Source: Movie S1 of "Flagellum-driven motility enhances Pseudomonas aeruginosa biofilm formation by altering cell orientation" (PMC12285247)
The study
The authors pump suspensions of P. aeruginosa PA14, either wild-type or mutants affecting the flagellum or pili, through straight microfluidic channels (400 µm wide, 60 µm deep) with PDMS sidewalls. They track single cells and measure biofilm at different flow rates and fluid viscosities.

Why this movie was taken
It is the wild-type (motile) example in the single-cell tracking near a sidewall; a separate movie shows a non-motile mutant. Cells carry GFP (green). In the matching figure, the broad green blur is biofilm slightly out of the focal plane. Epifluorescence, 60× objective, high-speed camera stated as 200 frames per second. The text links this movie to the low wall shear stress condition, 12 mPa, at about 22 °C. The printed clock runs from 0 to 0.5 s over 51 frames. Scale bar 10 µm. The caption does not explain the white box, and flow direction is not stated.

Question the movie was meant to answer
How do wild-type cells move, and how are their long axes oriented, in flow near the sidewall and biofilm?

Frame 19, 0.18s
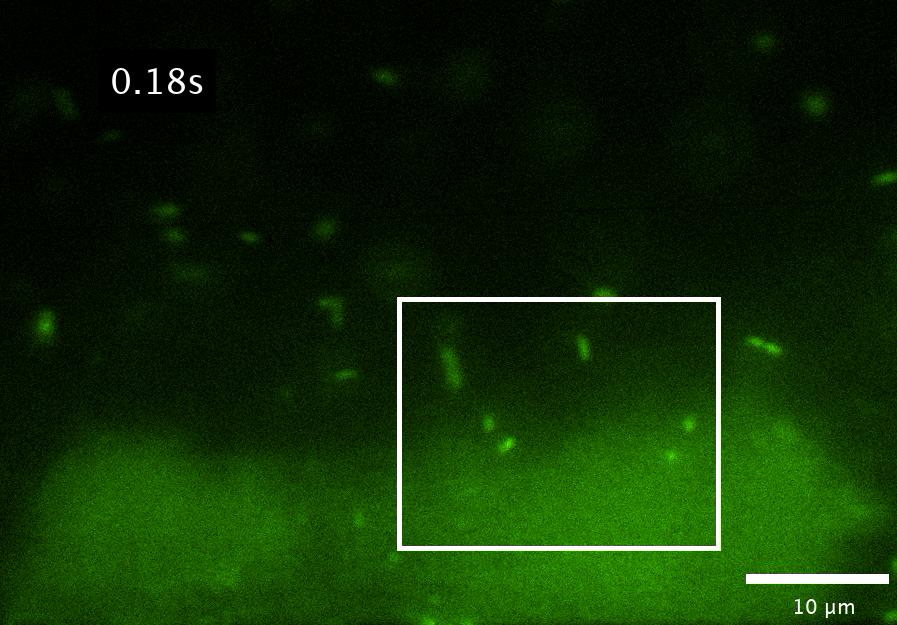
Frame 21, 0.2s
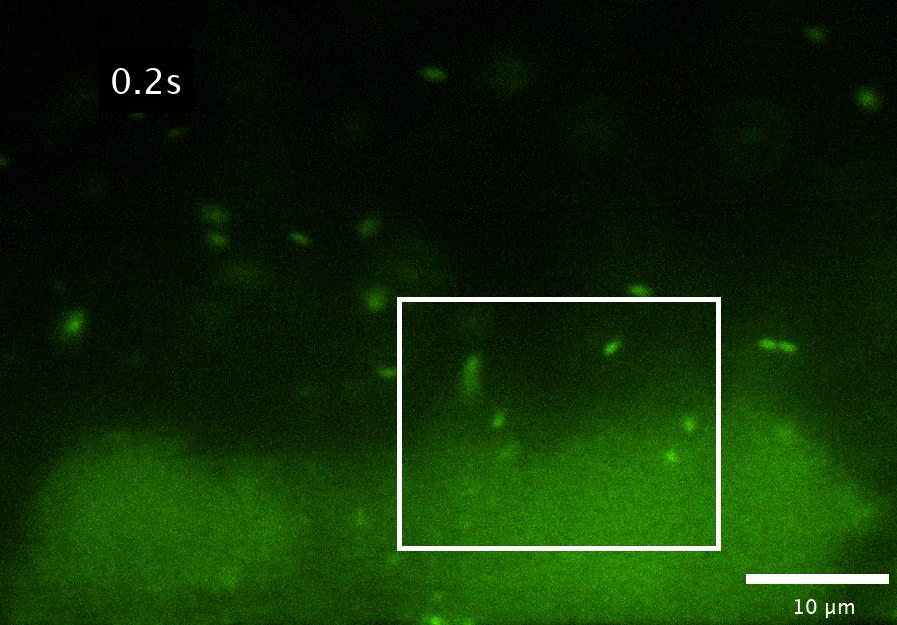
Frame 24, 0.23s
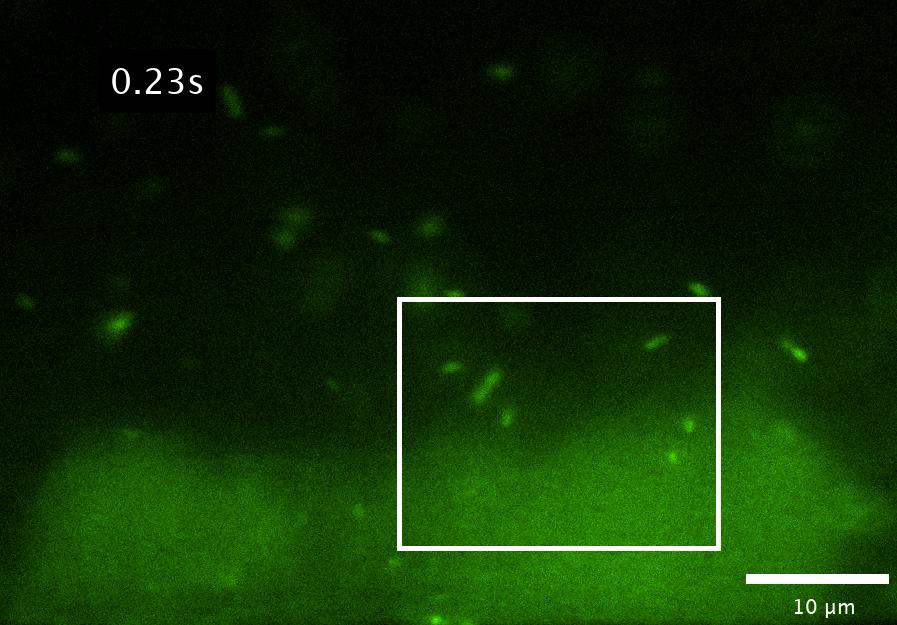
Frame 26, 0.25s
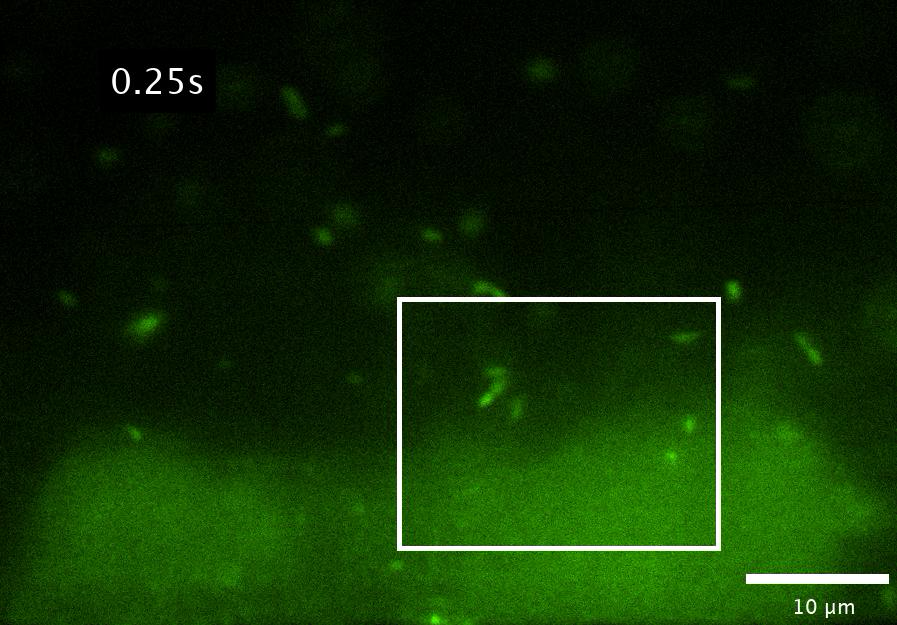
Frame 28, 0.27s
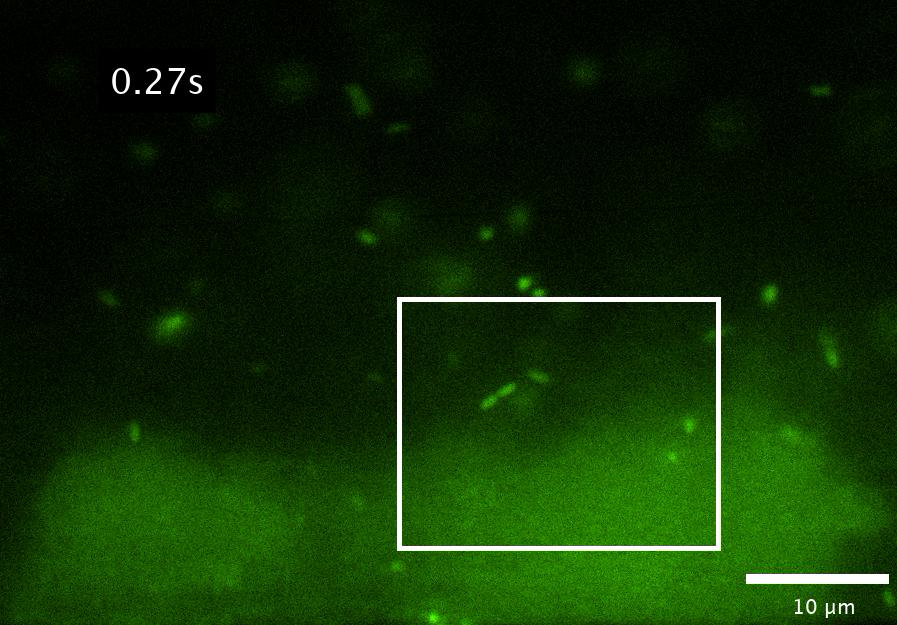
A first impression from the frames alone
One cell goes steadily out of focus while its drift falls by more than half. Seen: the cell is a fairly compact tilted rod until about 0.28 s, then widens continuously into a large dim disc. Estimated by eye, drift falls from about 95 µm/s (0.17–0.27 s) to about 80 (0.28–0.37 s) and about 35–40 (0.40–0.50 s), with only about 2–2.5 µm of wallward movement. Inference: it is crossing through the depth toward slower fluid near the channel floor or ceiling. At the nominal shear of about 12 per second, that wallward movement would account for only about 25–30 µm/s of the slowing. It is one of the longest continuous tracks in the film and shows that encounters with floor or ceiling could be hidden from a planar analysis. Turning to swim upstream could add to the slowing.

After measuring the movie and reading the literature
A drifting cell slows as it leaves focus
One swimming bacterium slowed from about 100 to about 37 micrometres per second while it blurred into a wide disc, probably because it moved in depth into slower fluid near the glass, although the depth was never measured.

What is missing comes first: no calibration of blur against depth exists for these films, the height of the tracking plane is not stated, and body direction is lost once the cell is a disc. The cause of the slowing is therefore inferred.

What is seen is solid for 1 cell. It enters at the left as a bright rod, rotates clockwise as a rod in this shear should, and swells into a wide faint disc while its drift falls: 100 um/s in frames 18-28, 69 in 33-38, 37 in 46-51. Disc radius grows from 0.77 um at frame 31 to 2.34 um at frame 51. A neighbour beside it stays sharp and the clock is regular. It moves 2.3 um toward the sidewall on screen, about 3.1 um relative to streamlines.

The control is informative but mixed. In the non-motile movie, 1 cell at constant wall distance blurs from R 0.47 to 1.53 um and slows from 64 to 50 um/s, while 2 in-focus cells at nearly the same height average 89 and 98. So slowing with blur does not require swimming. But another blurring track there speeds up, as a cell moving away from the glass might. In movie S3, 1 of 3 refitted tracks couples slowing to blur, weakly.

A simple flow model supports depth. With the focus 4 um above glass, depth plus wallward movement predicts 71, 59, 48 and 33 um/s against about 75, 67, 50 and 39 measured. This is a consistency check only: calibration is borrowed from S2, other focal heights fit less well or fail, the non-motile cell is overpredicted, and 2 cells in the main movie passed slightly nearer the wall at 108-162 um/s, against the model's wallward term. Upstream swimming and slowing beside the biofilm mound remain open. The first reader's shear of 12 per second is probably too low: the duct solution gives 21-25 at the sidewall, and the rod's rotation about 23-24 if passive.

The parts of the paper that I opened do not report this. Its analysis is planar. Fig. S3, the trajectory overview, was read only as a caption. Cells changing depth in flow, with depth-dependent flow subtracted, is established; defocus rings as a depth measure are standard; the 2D caution is in print for this species near a vertical wall. What remains is a practical caution about one cell in one film, not a new behaviour.

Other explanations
Swimming upstream as a major contributor: about 30%. For: wild-type cells swim at about 48-50 um/s (from the Fig. 4c fit in the caption), and the two faster neighbours weaken a purely advective account. Against: not needed in the z0 = 4 um model; the 1 non-motile cell also slowed with blur. The disc hides body direction, so untested.
Biofilm mound slowing the fluid beside it out of the focal plane: about 25% as a contributor; cannot be separated from the floor in one movie.
Wallward movement alone: about 10%. For: shear may be twice nominal. Against: 2 neighbours slightly nearer the wall were faster, and wallward alone predicts 62, not 39 (z0 4 um; with z0 6 um it gives 35).
Stage focus drift or timing artefact: under 2%. Identity swap: under 3%.
Contributors can act together, so these do not sum to one.

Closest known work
Nearest: PMC5082759 (opened, passages): E. coli tracked in 3D by holography in shear, with local flow at each depth subtracted. Same: cells change depth and advection depends on depth. Differs: species, calibrated depth, no sidewall biofilm.
PMC6668461 (opened, passages): 3D Lagrangian tracking of E. coli near surfaces in flow by refocusing. Differs: calibrated, about upstream turning.
PMC7820011 (opened, passages): P. aeruginosa in 3D near a vertical wall by light sheet; warns that 2D approaches may mislead. I saw no through-flow in the passages.
PMC4557086 (opened, passages): depth from out-of-focus ring diameter in a microchannel, calibrated with beads.
PMC3909247 (search entry only): 3D swimming of P. aeruginosa.
Left as new: only that this 1 cell in this movie does it; no new phenomenon.

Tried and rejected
Population curve of speed against blur: in the upper field defocused tracks are both fast (190-198 um/s) and slow (about 137-145), so blur alone does not mean slow; links swap between cells, not used quantitatively. S2 track at upper left blurs and speeds up. S2 wall position is loose (fitted y 370 or 382). S3: the search suggested a coupled case at y 237, but on refit blur fell from 0.97 to 0.82 um; y 344 slowed 39 to 22 while sharpening 0.52 to 0.34. First duct calculation overflowed, redone.

